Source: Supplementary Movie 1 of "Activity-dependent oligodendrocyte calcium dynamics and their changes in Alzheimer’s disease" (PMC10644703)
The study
The authors use in vivo two-photon microscopy through a cranial window to film calcium in oligodendrocyte-lineage cells of the mouse motor cortex, and test how neuronal activity, neurotransmitter receptor blockers and an Alzheimer's disease model relate to it.

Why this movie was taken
It accompanies the basic recordings in PLP-GCaMP6 mice, in which the PLP promoter drives the calcium indicator GCaMP6 (brighter when calcium rises) mainly in oligodendrocytes and their precursors. Cells were imaged before and after tetrodotoxin on the brain surface; which condition this file shows is not stated, and baseline is only likely. Single panel, one colour-coded channel, apparently dark purple (low) through orange to white (high). Imaging depth was 100–250 µm, at 500 or 1,000 ms per frame; which rate applies here is not stated. No clock or scale bar is visible.

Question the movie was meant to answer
Does the GCaMP signal of such a cell change over time in the living brain, and if so, where and how?

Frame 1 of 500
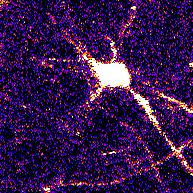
An oligodendrocyte-lineage cell sits in the motor cortex of a living mouse, with its soma sending out about half a dozen processes. The PLP promoter labels both mature oligodendrocytes and precursors, and this frame cannot settle which one this is. In mature cells, such processes reach axons and end in myelin sheaths. The long, thin, gently curved strand that crosses the thickest process, away from the soma, could be a sheath along an axon or a process of a neighbouring cell.

In other work, calcium in these cells enters through membrane channels and exchangers or is released from the ER and mitochondria, then is cleared by pumps. Because thin processes hold little volume and diffusion along them is limited, they can signal apart from the soma. Local calcium is linked to sheath growth and retraction, and neuronal activity is one possible trigger, which the study tests with tetrodotoxin.

At this moment GCaMP6 fills the soma and thick proximal process to display saturation, while finer branches are dim and broken. That gradient partly reflects cytoplasmic volume and indicator content, so it does not show that somatic calcium is high, and small somatic rises may be hidden. A short, isolated bright segment below the soma may be a process crossing the focal plane or a local calcium rise; only later frames can tell.

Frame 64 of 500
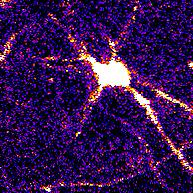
Two processes that leave the soma together, opposite the thickest one, probably had a modest shared calcium rise. Their GCaMP6 signal is about a third higher at frames 10–25 than at 35–60, and the base of the neighbouring process also starts bright and dims by about frame 20. The rise therefore lasted roughly 12 or 25 s, depending on frame rate. Calcium entry through the membrane or release from stores could each produce it, with pumps then restoring the resting level.

The curved line at the edge of the field, well away from the soma, is probably not a process that is signalling. It is bright at frame 64 but not at 63, and other lines or blobs flashed in the same small patch at frames 12, 25 and 39–40, each with a different shape and gone within one or two frames. A sheath or process with rising calcium should light the same path each time and fade more gradually. Something moving quickly through that patch, such as a cell in a capillary, fits better, though no vessel marker tests this.

The isolated segment below the soma is already gone at frame 2, so it may be a passing body too. The soma remains saturated, so its calcium cannot be read.

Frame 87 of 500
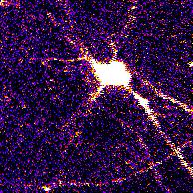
The cell shows no clear calcium event in this stretch; its fine processes stay near their resting GCaMP6 signal. The outer part of the thickest process is slightly brighter, by less than a tenth, which is too little to call a rise. That quiet interval gives a baseline against which later local changes can be judged.

The bright line at the edge of the field is gone by frame 65, one frame after it appeared, so it lasted at most about 1 or 2 s. Smaller flashes follow in the same patch at frames 71, 78 and 84, each for a single frame and each at a slightly different place. Clearance by pumps would leave the same structure fading in place, so repeated passage of something mobile, perhaps cells in a small vessel, remains the better reading. Nothing here shows which object it is.

The patchy dimming of this cell's branches is within frame-to-frame flicker, and the current frame's coarser grain makes fine processes look thinner. The saturated soma remains uninformative.

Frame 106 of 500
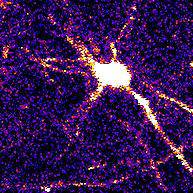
Two fine processes beside the soma, on the side opposite the thickest process, have probably begun a modest local calcium rise together. One is nearly straight and the other arcs just below it. Averaged over successive frames, both are flat through about frame 95 and have brightened by roughly a quarter to a third by 106, with the half-way point near frame 102. Their traces were visible before, so neither grew out. A short stub close to the soma, between this pair and its neighbouring processes, brightens over the same frames. Calcium entry or store release in this sector of the cell is one explanation.

A small axial shift is less likely, because the soma's outline and most other processes keep their signal. The straight process looks dim near the soma at frame 106 only as single-frame flicker.

The short segment that lights up below the soma at frame 106 is absent at 105 and 107, and lies in a different place from the segment seen at frame 1. It therefore resembles the one-frame flashes at the field edge more than a recurring calcium signal. The soma stays saturated.

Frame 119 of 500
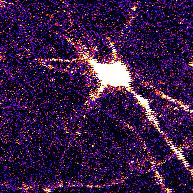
The outer part of one thin branch is having a clear local calcium rise. This branch arcs below the soma, roughly alongside the thickest process. Its outer end begins to brighten near frame 106, is half-way up by about 111–118 and still bright at 119, while the part nearer the soma hardly changes. Calcium entry or store release confined to that end, with little diffusion inward, would give this pattern. The outer part of the thickest process also brightens from about 107–109, so two neighbouring processes are active at once.

The fine pair beside the soma keeps the modest rise noted before. Both the straight process and the arc below it are near their highest level around frame 113 and remain raised. The arc looks patchy at 108, 115 and 119 because single frames are noisy near the detection limit, not because the signal has gone.

The isolated segment below the soma is gone by frame 107, so it lasted one frame and shows no sustained rise. The saturated soma remains unreadable.

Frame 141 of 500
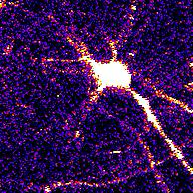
The outer part of the thin branch below the soma is ending its calcium rise. Its end reaches about two and a half times its resting GCaMP6 signal near frame 126, falls half-way by 136–138 and is almost back to rest at 141. Counted between half-levels, the episode lasted about 13 or 27 s. Sustained entry or repeated store release, balanced by pumps, could hold such a level until the source weakened.

The thickest process has meanwhile built up its own rise. Its outer part was already raised near frame 108, while the stretch nearer the soma is half-way up only by about 132. Both are near their highest level at 139–140, roughly 40–50% above rest. The order suggests that signal developed in the outer part first. The end of the long crossing strand farthest from the crossing also brightens briefly, from about 119 to 136.

The arc beside the straight process loses its modest rise by about 130–136, which fits clearance. The short bright segment below the soma appears only at frame 141, aligned with the image rows, as expected for another fast-moving body or a scanning artefact. The soma stays saturated.

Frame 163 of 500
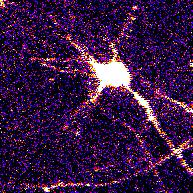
The strand that crosses the thickest process signals in two separate stretches, one after the other. The long stretch that runs below the soma rises first: it is half-way up by frames 141–144 and highest near 148, at 40–80% above rest. The short stretch beyond the crossing follows, half-way up at about 150 and still bright at 163. The part between them changes by only about a fifth. A wave that weakens on the way could do this, as could two compartments with separate calcium entry or store release, for instance two sheaths along one axon. In the long stretch, the part nearer the crossing is cleared by about 159, while the part farther away stays raised to the end.

The thickest process loses its rise over the same frames: its outer part is half-way down by 145–155 and its inner part by about 157. That dimming fits calcium clearance in a process that had just been active, so a tilt is not needed.

The thin branch below the soma is back at rest by about frame 146; its clearer look at 145 is flicker on top of that decline. The row-aligned segment is gone by 142. The soma remains saturated.

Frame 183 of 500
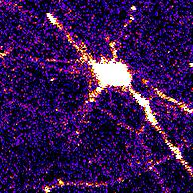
The distal part of the long process that extends from the soma opposite the thickest one is having a strong local calcium rise. Its outer end is faint through frame 166, half-way up by 169 and highest near 182, at about two and a half times its resting signal. Stretches nearer the soma follow later and less strongly: half-way at about 173–175 in the middle and 176 or later close to the soma, where the gain is only about a fifth. Calcium entering or leaving stores near the tip and spreading inward with loss would fit. The process was already traceable, so this is not outgrowth.

Meanwhile the strand crossing the thickest process loses signal on its far side, half-way down at about 172 and at rest by 175–180, consistent with pumps clearing calcium. The gain at the distal process came before this loss and the soma held position, which favours separate local signals over tilt.

The straight process and the arc below it have a second modest shared rise, from about 161 with a peak near 170, that fades by 183. The short segments at the field edge at 180 and 183 each last one frame, like the earlier flashes in that patch.

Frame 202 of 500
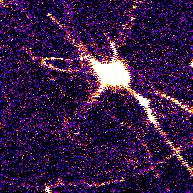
Two fine processes beside the soma, the straight one and the arc below it, are having a larger shared calcium rise. Both are faint at frame 183. Their signal begins to rise near 186, is half-way up by 190–191 and stays high through 202, tracing a loop for at least 6 or 12 s. The lower arc nearly doubles, while the straight process gains about 40%. The slow onset and plateau suggest continued calcium entry or store release that outpaces the pumps. The loop may be one branch folding back or two meeting; the fainter trail that appears beyond its tip by 196 may be a continuation. The same pair had weaker shared rises before, so this sector of the cell signals repeatedly.

The distal end of the neighbouring long process dims over the same frames, half-way down by about 194–198. Between half-levels its episode lasted about 15 or 29 s, as expected if calcium is then cleared. A depth shift could in principle trade one for the other, but the soma, the small fixed bright points and most other processes keep their signal. The short edge segment is gone by 184, so it was only a flash.

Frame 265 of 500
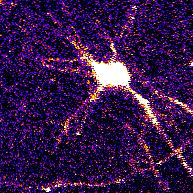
The cell passes through a series of local calcium rises in different processes. The loop beside the soma ends its long one: its lower arc peaks near frame 208, is half-way down by 231 and near rest by about 250, so the episode lasted roughly 20 or 40 s between half-levels.

The strand crossing the thickest process signals next, below the soma. Its end farthest from the crossing is raised between about 212 and 249. The adjoining stretch toward the crossing rises about 30 frames later, at 243–258. A slowly advancing wave could do this, but the sharp step suggests two compartments with separate sources.

The outer end of the thin branch below the soma has a second rise at almost the same moment. Its signal roughly doubles near 246 and is half-way down by 252, so it lasted about 6 or 12 s, half as long as its first. This branch crosses the strand, and a shared trigger is possible but untested.

Last, the longer of the two branches of the process below the soma brightens from about 255 and nearly doubles in its middle by 261. Earlier traces mark its path, so it did not grow out. It is fading again at 265. The soma remains saturated.

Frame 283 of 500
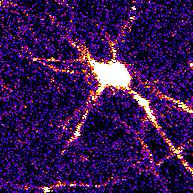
The shorter branch of the process below the soma has a calcium rise that starts at a fixed hotspot. The hotspot is a small bright point at frame 265, and its signal is half-way up by 271. Signal then fills in on both sides, half-way by 273–274 toward the soma and 275–277 toward the tip. By 283 the branch is a nearly continuous line at about twice its resting signal. Local entry or store release followed by short-range spread would fit; the hotspot was bright at rest as well, as a swelling or bend holding more indicator would be. Its trace already existed, so this is not outgrowth.

The longer sibling branch is half-way down from its own short rise by about 267 and stays faintly raised, so the two branches are active one after the other rather than together. Separate calcium control in each would explain this.

The loop beside the soma, which had returned near rest, has a brief new rise: its lower arc brightens from 269, peaks near 275 and is largely down by 282, about 5 or 11 s between half-levels. Its outer stem starts to light up afterwards, which makes the rounded end look pointed by 280.

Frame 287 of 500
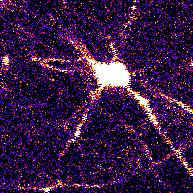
The cell's ongoing signals continue without a clear new onset over these four frames (2 or 4 s). The branch below the soma keeps its hotspot and both flanking stretches bright, consistent with calcium held up by continued entry or store release. The loop's two processes stay visible apart from patchiness at 284. At 286–287 they meet at a short, bright outer stem, which favours two branches joining over one folding back.

The compact bright spot at the field edge, beyond the outer tip of the loop, is probably not a calcium rise. It is at background through frame 286 and present at 287. It lies in the small patch where other spots and curved lines have flashed throughout the movie, among them a similar spot at frame 94 and another at 275, nearly always for one frame. Something mobile passing through, such as a cell in a small vessel, fits that history better than a swelling whose calcium jumps and clears within a frame. Nothing visible links it to this cell. The soma remains saturated.

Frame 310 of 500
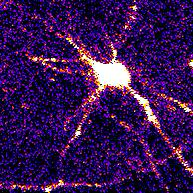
The loop beside the soma has another shared calcium rise. Both processes brighten again after frame 284 and are highest at about 292–299, the lower arc at roughly 80% above its early resting signal and the straight one at about 30%. The outer stem is brightest at 288–297. The lower arc is half-way down by 305, while the upper process fades more slowly. The two arms therefore rise together but clear at different rates, as expected if each has its own balance of entry and pumping.

The hotspot branch below the soma stays bright, which points to sustained calcium on top of an indicator-rich swelling, because its flanking stretches also remain raised. Its longer sibling gains about a quarter around 291–304 and falls again. The upper of the two long processes opposite the thickest one starts to brighten from about 302.

The oblique streak at frame 295, between the hotspot branch and the thin branch, is absent at 294 and 296. Similar one-frame streaks have appeared in that same patch before, at varying positions, so this is probably a moving body and not a brief calcium event in a process. The compact edge spot also lasted only one frame.

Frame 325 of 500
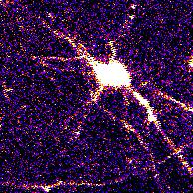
The branch with the hotspot below the soma is clearing its long calcium rise. The stretch beyond the hotspot was already weakening, the part toward the soma is half-way down by 317 and the hotspot itself by about 324. Counted from about 271, the episode lasted roughly 25 or 50 s. Weakening entry or store release, with pumps catching up, would fit. The last signal remains at the hotspot, where a source or a larger volume could hold it longest. A swelling rich in indicator cannot alone explain this dimming.

Other parts of the cell switch on as it fades. A short stub beneath the soma doubles its signal between about 317 and 325. The inner and middle parts of the thin branch alongside the thickest process, which were quiet when its outer end signalled before, rise by 40–50% at about 320. The upper long process opposite the thickest one also stays raised. Such an exchange could suggest a tilt, but small fixed bright points in several parts of the field keep their signal within about 5%, so separate local calcium rises are more likely. The loop's lower arm is near rest while its upper arm stays slightly raised. The saturated soma stays unreadable.

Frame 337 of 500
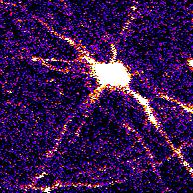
The long branch below the soma, sibling of the hotspot branch, is starting a strong calcium rise. It is at rest through about frame 332. Its outer stretch begins to brighten at 333 and is half-way up by 335–336. The middle is rising by 337, but the part near the soma has hardly changed. The signal thus starts well away from the soma and is moving inward, which fits local entry or store release followed by short-range spread or a slow regenerative wave. The branch had a brief weaker rise around 261, so it did not grow out now; a gap before its bright far end is still visible at 337.

The stub beneath the soma and the inner thin branch lose their rises over the same frames: the stub is bright until about 331 and almost at rest by 337, and the thin branch is half-way down by 330–335. A depth shift would explain such an exchange, but the small fixed bright points stay steady and the branch brightens progressively along its length, so separate calcium signals fit better. The loop's outer stem brightens again, by about half. The hotspot is now back near its resting brightness. The soma remains saturated.

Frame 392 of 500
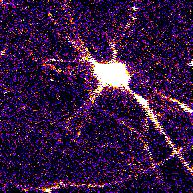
The long branch below the soma completes its inward-spreading calcium rise, holds it and then clears it. The stretch near the stem is half-way up by about 341–344, some nine frames (4.5 or 9 s) after the outer stretch, over a distance of about one and a half soma widths. Signal also reaches the tip by 337–341, and the stretch of long strand that the tip meets rises with it, half-way at 340. That shared rise suggests the branch and this part of the strand are one continuous compartment, as a process and its sheath would be. The rest of the strand does not follow.

The branch and a short side spur are brightest at about 353, up to more than three times rest. The part near the soma is half-way down by 363–365 and the outer part by 372–380; nearly all is gone by 388. From first rise to clearance, the episode lasted about 27 or 55 s.

A depth shift is unlikely, because small fixed bright points stay steady. The upper long process opposite the thickest one ends its own rise by about 355–360, and its far end has a brief one peaking at 372. The old hotspot persists throughout, fitting an indicator-rich swelling. The soma remains saturated.

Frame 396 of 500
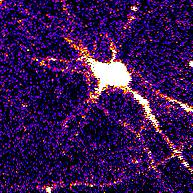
The cell shows no new sustained calcium event over these four frames (2 or 4 s); its fine processes are probably near their resting GCaMP6 signal, close to the detection limit. The loop beside the soma stays faintly lit. Its outer stem returns at frame 394 and remains, in broken form, at 396, so its loss at 392 was only flicker and is not evidence of clearance. The loop's tip looks hooked at 394 but pointed at 393 and 395, a reversal too fast for remodelling and better explained by noise or tissue motion during the scan.

Below the soma, a faint soma-facing stretch of branch is traceable at 394 and 395 and weak again at 396, with no return of the earlier plateau. That fits calcium staying low there after clearance. The old hotspot is indistinct in frame 396 alone, but averaged over these frames it is still about twice as bright as the branch beyond it, so it remains a likely indicator-rich swelling. A short link between the thickest process and the thin branch beside it is brighter than its usual level, by about half, and may hold a modest calcium rise. The saturated soma stays unreadable.

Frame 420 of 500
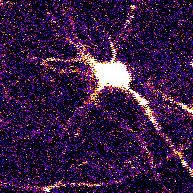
One short stretch of the long strand that crosses the thickest process has a brief, confined calcium rise. It lies below the soma, in the part that signalled at about frames 243–258. Its signal is half-way up by 409, highest near 413 at about 60% above rest, and half-way down by 419, so the episode lasted about 5 or 10 s. The stretches on either side change little, as expected if calcium entry or store release is local and pumps limit its spread. The end nearer the crossing looks faint at 420, but that is within its frame-to-frame flicker.

The outer stem of the loop also has a modest rise, by about a third, from roughly 398 with its highest level near 412; it is fading by 420, while the loop itself stays faintly lit.

The cell's other fine processes show no sustained event. The forked branch below the soma and the thin branch alongside the thickest process are both clear at 408, faint at 412, partly back at 416 and weak at 420. Because they fade together in coarser-grained frames, this is better read as detection-limit flicker than repeated clearance. The soma remains saturated.

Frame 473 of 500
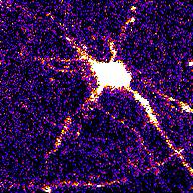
The long branch below the soma has two more calcium rises, after the large one that ended by about frame 388. The first is brief and weak: it starts near 442, peaks at 447–450 and is back near rest by 456, so it lasted about 4–6 or 8–12 s between half-levels. The second begins at 456–461 and is still building at 473, when the middle and outer stretch are brightest, with a weaker gap toward the soma. Brightness concentrated away from the soma again fits local entry or repeated store release, with limited diffusion, better than spread from the soma. It does not reach the tip strongly, so the extent of activity in one branch varies from episode to episode.

The distal process opposite the thickest one also brightens, by about half from 457 onward. A depth shift is less likely to explain both, because small fixed bright points keep their signal; the two processes may share a trigger. The loop's lower arc gains slightly at about 451–469.

The crossing end of the strand shows only flicker. The old hotspot is distinct again at 473, which fits an indicator-rich swelling. The saturated soma stays unreadable.

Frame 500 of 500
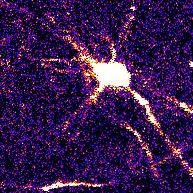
The stretch of the crossing strand that lies below the soma, toward the end farthest from the crossing, is having its strongest calcium rise as the movie ends. Its signal starts up at about 477, is half-way up by 486, reaches display saturation in places by 491 and is highest at frame 500, at nearly twice its resting level. The stretch toward the crossing stays faint beyond a sharp boundary, so entry or store release seems confined to one segment, as could happen in a myelin sheath, though its identity is unproven. The same segment was raised at about 141–166 and 212–249, so it signals repeatedly.

The long branch below the soma peaks near 482 and is half-way down by 492–494 and mostly gone by 500. This rise, from about 458, lasted roughly 20 or 40 s, shorter and weaker than the one that peaked at 353. The thin branch alongside the thickest process brightens from about 484 in its middle, by some 60%, and is still rising. A tilt is a poor explanation, because small bright points away from these processes change little.

Overall, the processes show changing signals that are mostly local; the saturated soma never became readable.

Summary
An oligodendrocyte-lineage cell keeps its soma and processes in place for about 4 or 8 min, depending on frame rate, while GCaMP6 signal rises and falls in separate fine processes. In such cells calcium enters through the membrane or leaves stores, and pumps then clear it. Thin processes limit its spread, so each can signal alone. Most episodes lasted 5–25 or 10–50 s. The thin branch signalled at its outer end at about frames 106–145 and again at 238–257. A distal process brightened from its tip inward at 166–206. A loop of two processes rose together several times, most strongly at 186–246. One branch below the soma was lit from a hotspot at 269–328, and its longer sibling at 333–388 and, more weakly, at about 255–272, 442–456 and 458–496. The strand crossing the thickest process signalled in separate stretches, ending with a strong rise from 477 to 500. Flashes of one or two frames in two small patches, at the field edge and below the soma, are probably moving bodies and not this cell's calcium. No process clearly grew or retracted.

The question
The movie largely answers this. GCaMP6 signal does change over time in the living cortex, in short stretches or single branches, while other processes change little. Depth shifts are an unlikely cause of the main events: small fixed bright points keep their signal, no lateral drift occurs, and rises begin at one place and spread along a process. One focal plane without a calcium-insensitive marker still cannot exclude every movement, and noise hides weak events. The saturated soma is unreadable, so somatic changes remain unknown. Other in vivo work in mouse cortex likewise finds signals mainly in processes and rarely in somata, with longer events in mature oligodendrocytes (about 3 s on average) than in precursors (about 1.3 s) [PMC10709653]. The episodes here are longer than either average, though definitions and conditions differ. Nothing here tests neuronal activity as a cause.

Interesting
1. The long branch lit first in its outer stretch (half-way at 335) and last near the soma (344), and the part of the strand that its tip meets rose with it (340). Branch and strand segment may be one compartment, such as a process and its sheath. Confidence is high for the order and moderate for the continuity. A myelin label and volumetric imaging would test it.

2. Stretches of the crossing strand rose one after another: below the soma at 141–144 and then beyond the crossing at 150; and at the end farthest from the crossing at 212, then in the adjoining stretch at 243. Sharp boundaries suggest separately controlled compartments, perhaps sheaths along one axon, but a slow wave is possible. Confidence in the sequence is fairly high; the strand's identity is unknown. An axonal calcium indicator in another colour would test it.

3. The two arms of the loop rose together at about 102, 165, 190, 271 and 285, but the lower arc usually gained about twice as much or more. A shared trigger acting on branches with different entry or pumping could do this. Confidence is moderate, because the upper arm's gains are small. Blocking channels or deleting IP3 receptors, with more events counted, would test the source.

